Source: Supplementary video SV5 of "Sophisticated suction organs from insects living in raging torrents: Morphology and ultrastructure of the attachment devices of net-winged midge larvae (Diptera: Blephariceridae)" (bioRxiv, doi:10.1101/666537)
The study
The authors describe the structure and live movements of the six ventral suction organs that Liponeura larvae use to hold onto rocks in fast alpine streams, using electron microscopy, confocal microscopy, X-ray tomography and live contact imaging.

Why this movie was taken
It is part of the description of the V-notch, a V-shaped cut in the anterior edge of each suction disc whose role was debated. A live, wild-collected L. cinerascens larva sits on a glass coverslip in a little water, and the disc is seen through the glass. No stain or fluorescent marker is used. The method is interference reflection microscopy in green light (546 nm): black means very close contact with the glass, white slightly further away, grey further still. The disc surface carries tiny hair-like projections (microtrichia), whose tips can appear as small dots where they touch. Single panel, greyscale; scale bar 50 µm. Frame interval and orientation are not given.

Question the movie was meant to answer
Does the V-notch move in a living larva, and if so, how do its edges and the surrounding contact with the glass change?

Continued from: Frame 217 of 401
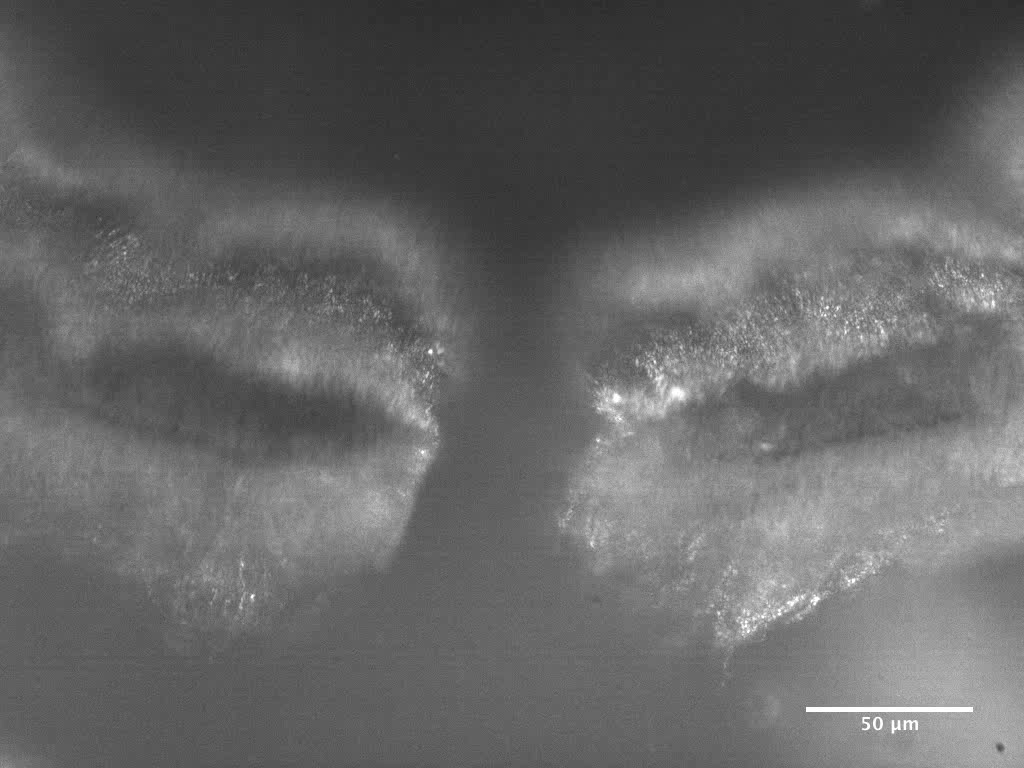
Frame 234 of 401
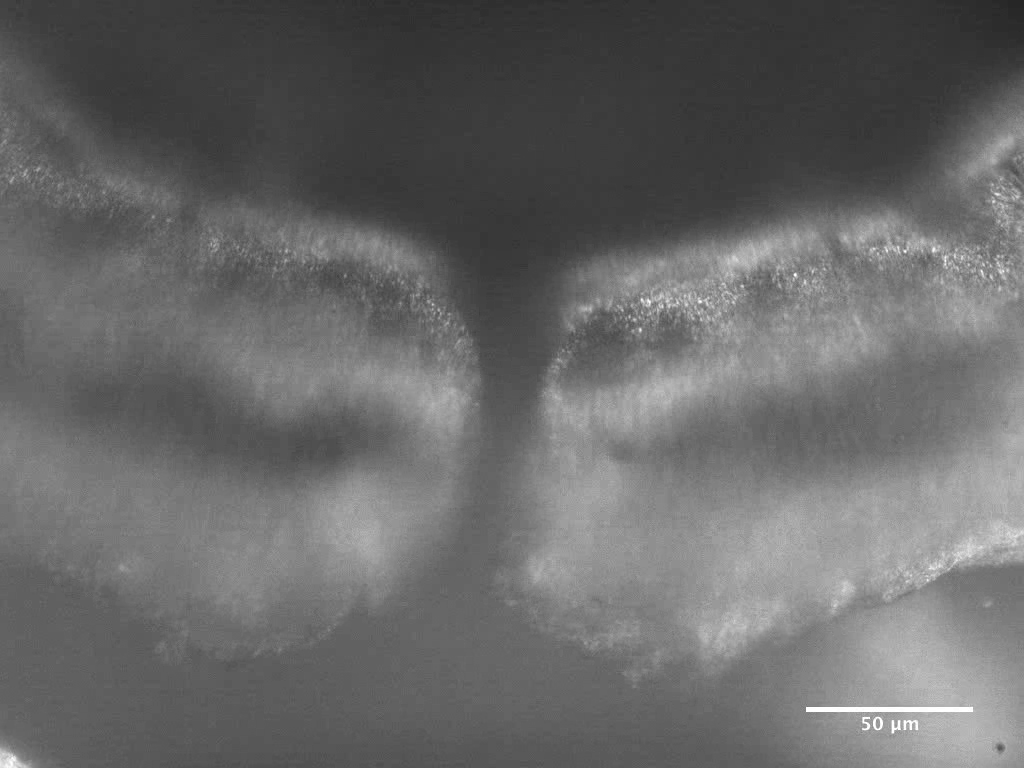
The larva is now letting the V-notch close, with both flanks coming back toward the midline. The gap between their inner edges falls from about 43 to 20 µm, slowly at first and fastest around frames 225–229. The brighter-fringed flank travels about twice as far as the opposite one, so this cannot be simple sliding of the disc. The outer ends of the flanks lag: the gap across the fringe is still about 30–35 µm when the inner edges are 20 µm apart, so the notch closes from the inside outward. Probably the pull that spread the notch is easing and the springy cuticle is recoiling, although a muscle that closes the notch would look the same.

The disc also shifts slightly inward and then about 12 µm rimward, but the debris on the glass has blurred out, so stage movement is possible. Its disappearance marks a focus change away from the glass in the first few frames, which explains why fringe tips dull and the sharp dots move inward. Contact at the rim therefore cannot be judged here. A channel still crosses the border, so strong suction under the disc is unlikely.

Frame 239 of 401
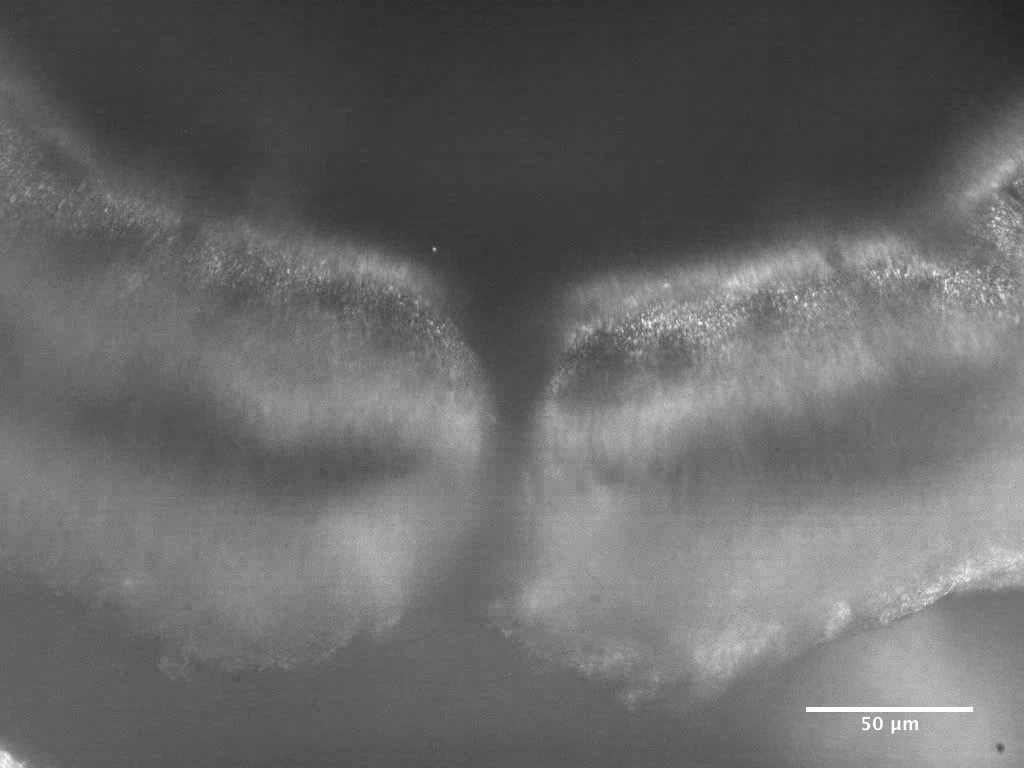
The larva keeps letting the V-notch close, but more gently, and the disc shifts rimward by about 5 µm at the same time. The gap between the inner edges narrows from about 20 to 13–15 µm, while the outer ends beside the fringe stay about 30 µm apart, so closure is still running from the inside outward. The edges waver by a micrometre or two on the way, resembling the twitches before the opening. Sliding alone cannot bring the flanks together, so closing continues alongside it, through elastic recoil or a continuing muscle pull.

No feature on the glass is in focus now, so the rimward shift could be the larva or the stage. On the brighter-fringed flank the inner tip band keeps its pattern as it travels, which suggests little change of height. On the opposite flank, tips at the notch edge grow duller, perhaps as that edge rolls. The fringe stays hazy because the focal plane lies away from the glass, so contact there is unknown. A channel still crosses the border, which argues against a seal.

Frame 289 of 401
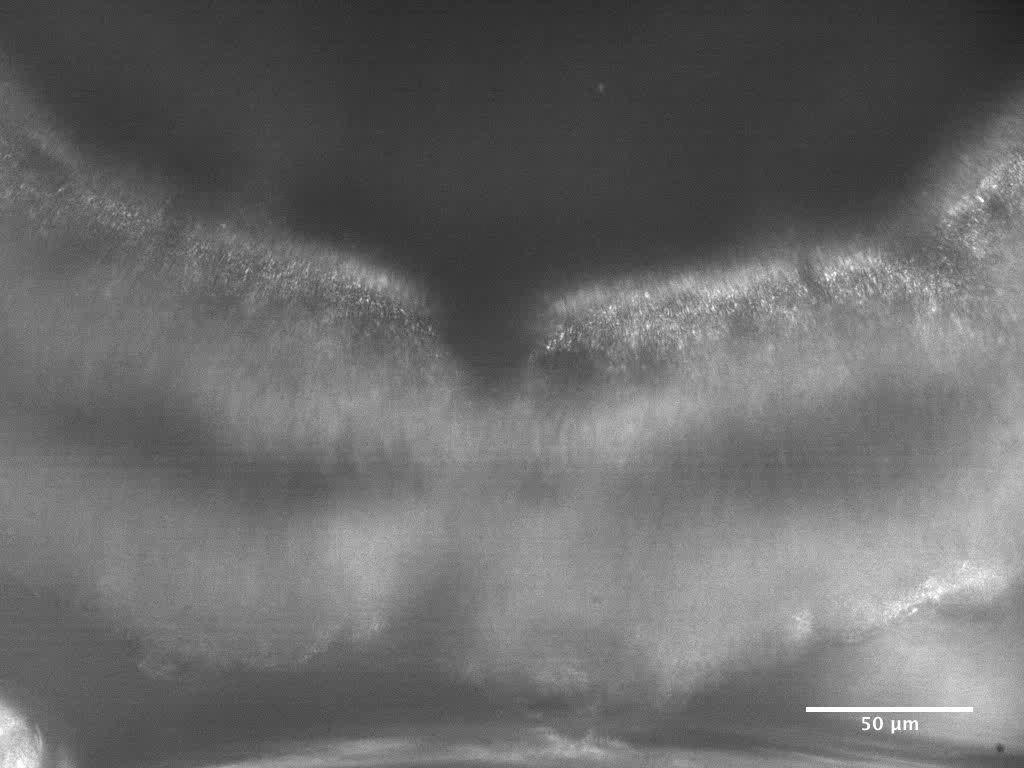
The larva brings the V-notch flanks together and keeps them joined, ending the open state. The remaining channel narrows mainly as the brighter-fringed flank swings inward. The edges nearly meet, spring a few micrometres apart for a frame or two, last at frame 252, and then join at about 253–254. These late partings resemble the twitches before the opening and cease once the flanks are joined. The closure happens while the disc is still in focus, so it is real. Elastic recoil or a closing muscle could explain it, and the flanks may overlap slightly. A cleft remains at the fringe.

Just after, the view turns hazy, sharp tips shrink to a narrow line along the disc's inner edge, and a curved structure beyond the fringe comes into view. Focus has probably moved further from the glass, and partly back by the end, so these changes do not show the disc lifting and resettling. The broad wedge left between the flanks is the inner mouth of the V. It was already about as wide while the channel was narrow, so it is not unfinished closing. Whether the rim has sealed cannot be judged from this focal plane.

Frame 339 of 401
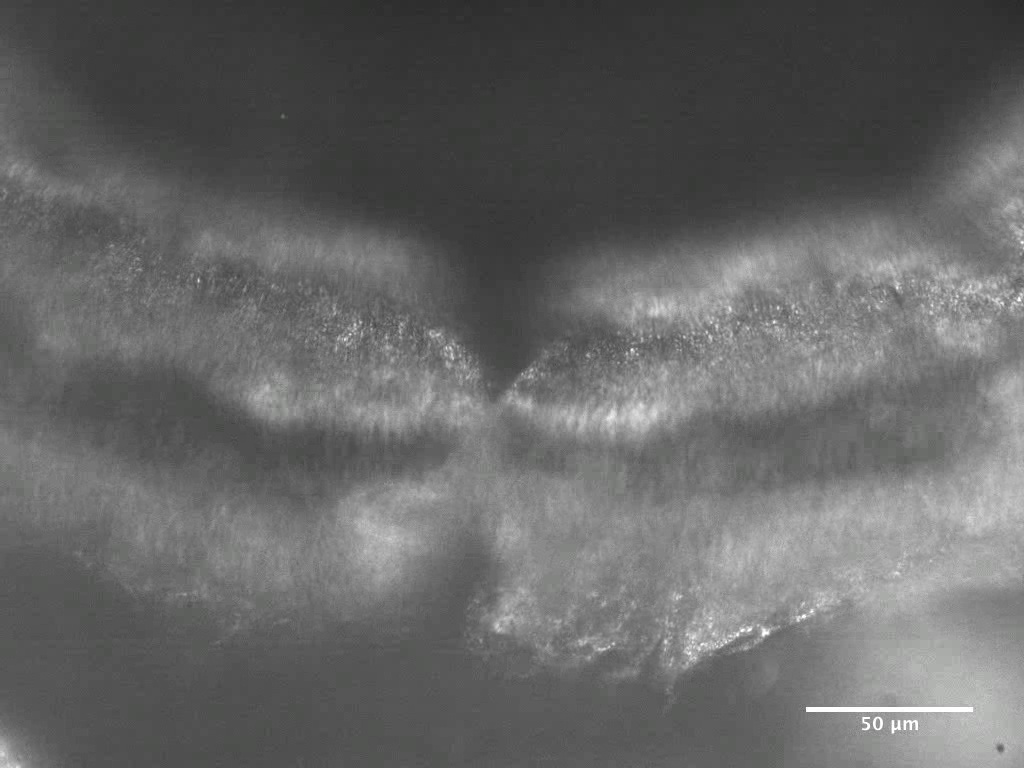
The larva keeps the V-notch closed, in a form much like the one before opening, so the opening looks reversible. No channel reappears along the seam, and the brief twitches seen during closing do not return. The blunt floor of the wedge narrows a little at first and then becomes a sharp V at about frames 323–326. The mouth of the V stays about 40 µm wide throughout, so this is probably not the flanks drawing together.

The sharpening comes with an inward blur of the disc's inner edge, a rimward shift of the sharp tip bands and sharp tips along the brighter fringe. Blurred debris on the glass becomes visible again soon after, so focus has probably moved back toward the glass. A lower plane simply shows a lower, narrower part of the V. This need not mean that the disc tilts or resettles, and without truly black contact a tight seal is not shown.

Finally, apex, bands and fringe retreat together by about 8 µm with the notch still shut. The disc may be sliding again, although stage movement is possible because the debris is out of view for most of this step.

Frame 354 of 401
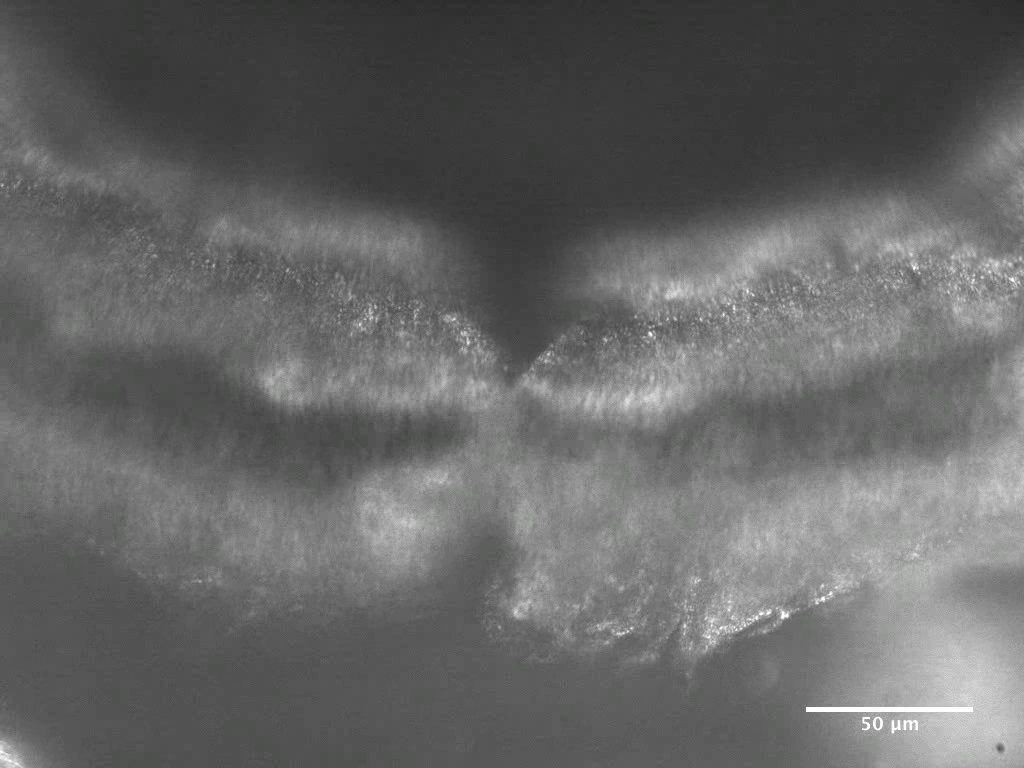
The larva keeps the V-notch closed while it draws the disc obliquely across the glass, away from the fringe and toward the brighter-fringed flank. The apex, tip-bearing bands, cleft and fringe all move together by about 6–7 µm, continuing the retreat that began late in the last interval. The disc creeps at first, and roughly half the distance comes in the last few frames, while the blurred debris on the glass beyond the fringe stays put. Body movement therefore pulls the disc over the glass, probably with weak contacts slipping.

The flanks ride along as one unit: no channel reappears along the seam, and the V keeps its shape. This again separates sliding from opening, supporting the idea that the wide spread needed an additional local pull, probably muscular. The tips along both inner bands and the brighter fringe remain sharp, so the disc's height changes little during the slide. The debris is still blurred, however, so these sharp tips probably lie above the glass and do not show that contact has recovered.

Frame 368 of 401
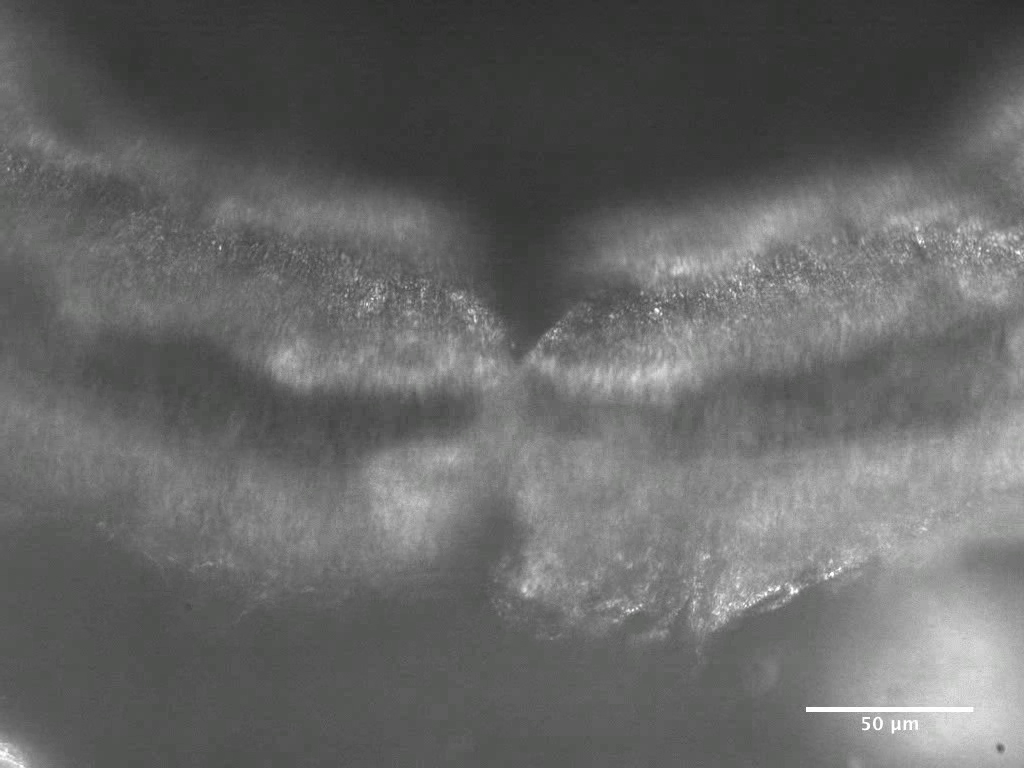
The larva keeps pulling the disc obliquely, away from the fringe and slightly toward the brighter-fringed flank, with the V-notch still closed. The apex, tip bands, cleft and fringe retreat together by another 7 µm or so, while the debris on the glass beyond the fringe stays put. The motion is again stepwise: the disc almost stalls, moves about 3 µm around the midpoint, slows to another near-stall, then shifts about 2 µm at the end. Contacts that hold and slip would explain this, as would intermittent muscle pulls on the body.

The apex stays a sharp V and no channel crosses the border, so repeated tugging alone does not spread the flanks. This again fits a separate, probably muscular, pull behind the wide opening. The inner microtrichial tips keep their pattern as they travel, so the disc's spacing from the glass probably changes little. Easy sliding suggests that suction has not been strongly restored, although the focal plane lies too far from the glass to show contact directly.

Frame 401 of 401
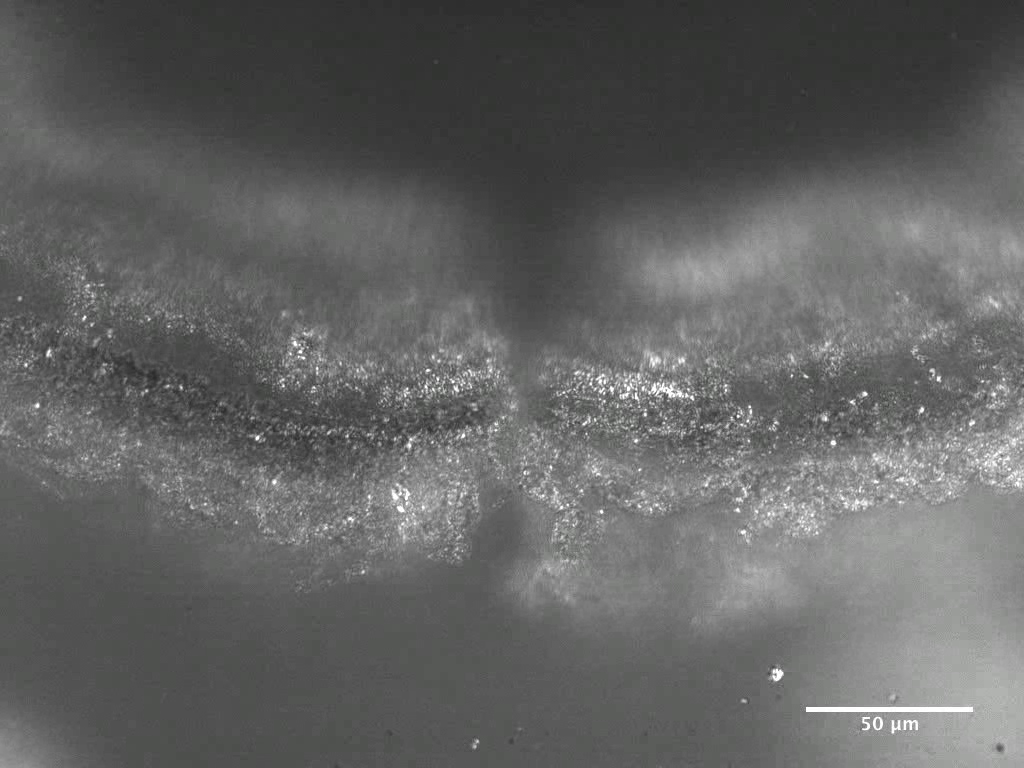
The larva keeps the V-notch shut and the disc comes almost to rest, after a slip of only about 2 µm toward the brighter-fringed flank. Most of the abrupt change that follows, at about frames 380–389, is refocusing onto the glass, because debris beyond the fringe sharpens together with the disc face.

At this plane, microtrichial tips cover broad, fairly continuous bands on both flanks, with dark patches among them and a beaded dark line along the rim, especially on the opposite flank, that may be closer contact. The tips reach both sides of the narrow seam, and no wide channel returns. An apparently attached disc filmed in the same study shows a more continuous dark line at its rim, so contact here is probably partial. The pattern then barely changes, so the disc may be seated, although holding still does not prove suction.

The protruding fringe on the brighter-fringed flank is now blurred, so it is probably raised off the glass, with a scalloped margin inside it lying closer. A similar arrangement was seen around the opening, at a focal plane further from the glass, which suggests that the disc was then held slightly higher than it is now. The reversible opening remains the strongest evidence for an actively moved notch.

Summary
A Liponeura suction disc grips when its flexible rim seals against rock and muscles raise a central piston, lowering the pressure beneath; dense microtrichia probably resist sliding. Without a frame interval, I give frame numbers. From 1 to about 103 the larva carries the disc roughly 44 µm rimward over the glass, then draws it back, often in steps. Debris on the coverslip barely moves after frame 14, so nearly all of this is the larva. From about 29 to 92 the notch edges twitch apart by 1–2.5 µm every three to five frames, then fall quiet. From about 148 they part briefly again, and by 179 the flanks have swung apart, leaving a gap of about 50 µm and a channel across the disc border. The notch stays open to 217, closes from the inside outward, twitches again, and joins at 253–254. It stays shut to 401.

The same debris shows when the view changes. The stage drifts about 15 µm at 150–183 and back after 210. Focus shifts at about 48–60, 210–220 and 380–389, and probably also at 254–260 and near 325. Between 60 and 210 it is steady, so changes of the disc face there are real.

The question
Yes, the V-notch moves in the living larva: the movie answers this clearly, but the contact changes only partly. Frames 145–179 show the flanks moving in opposite directions, which drift cannot produce; 179–217 show sustained opening, and 217–254 its reversal. At steady focus the disc probably lifts slightly at 93–110, the notch corner of the brighter-fringed flank lifts as the notch opens, and that flank partly resettles at 190–200 while the notch is still open. Tip changes after 210 are mostly refocusing, so recovery of contact on closing is not shown; at 401 tips reach both sides of the seam, with patchy dark contact. Active muscular opening is likely: a related species has paired apodemes for it (PMC8565926), and in another dyed water enters through the notch at detachment (PMC7286893). Muscle, water flow and suction loss are not shown here.

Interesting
The notch twitches repeatedly before opening and again while closing, but is quiet while the disc is lifted, held wide open, or finally shut. Trains of small muscle contractions, or pulses of body fluid, could cause this. I am sure of the movement, unsure of the cause. High-speed imaging with muscle or heartbeat recording could test it.

The flanks move partly independently: the brighter-fringed flank moves more in the twitches and travels about twice as far in early closing, and at 179 tips curve around the other flank's notch edge as if it rolls. Separate muscle control or uneven cuticle stiffness could explain this; confidence is moderate. Recording or ablating muscle on one side would distinguish them.

On the brighter-fringed flank, a blurred fringe projects beyond a sharper scalloped margin at 179 and 401. I am fairly sure the two lie at different heights. The outer fringe lies outside the seal in a related species (PMC8565926), but may help keep fluid out in another (PMC7286893), so its role here is a guess. Height-resolved imaging on smooth and rough transparent surfaces, with pull-off forces, could test it.

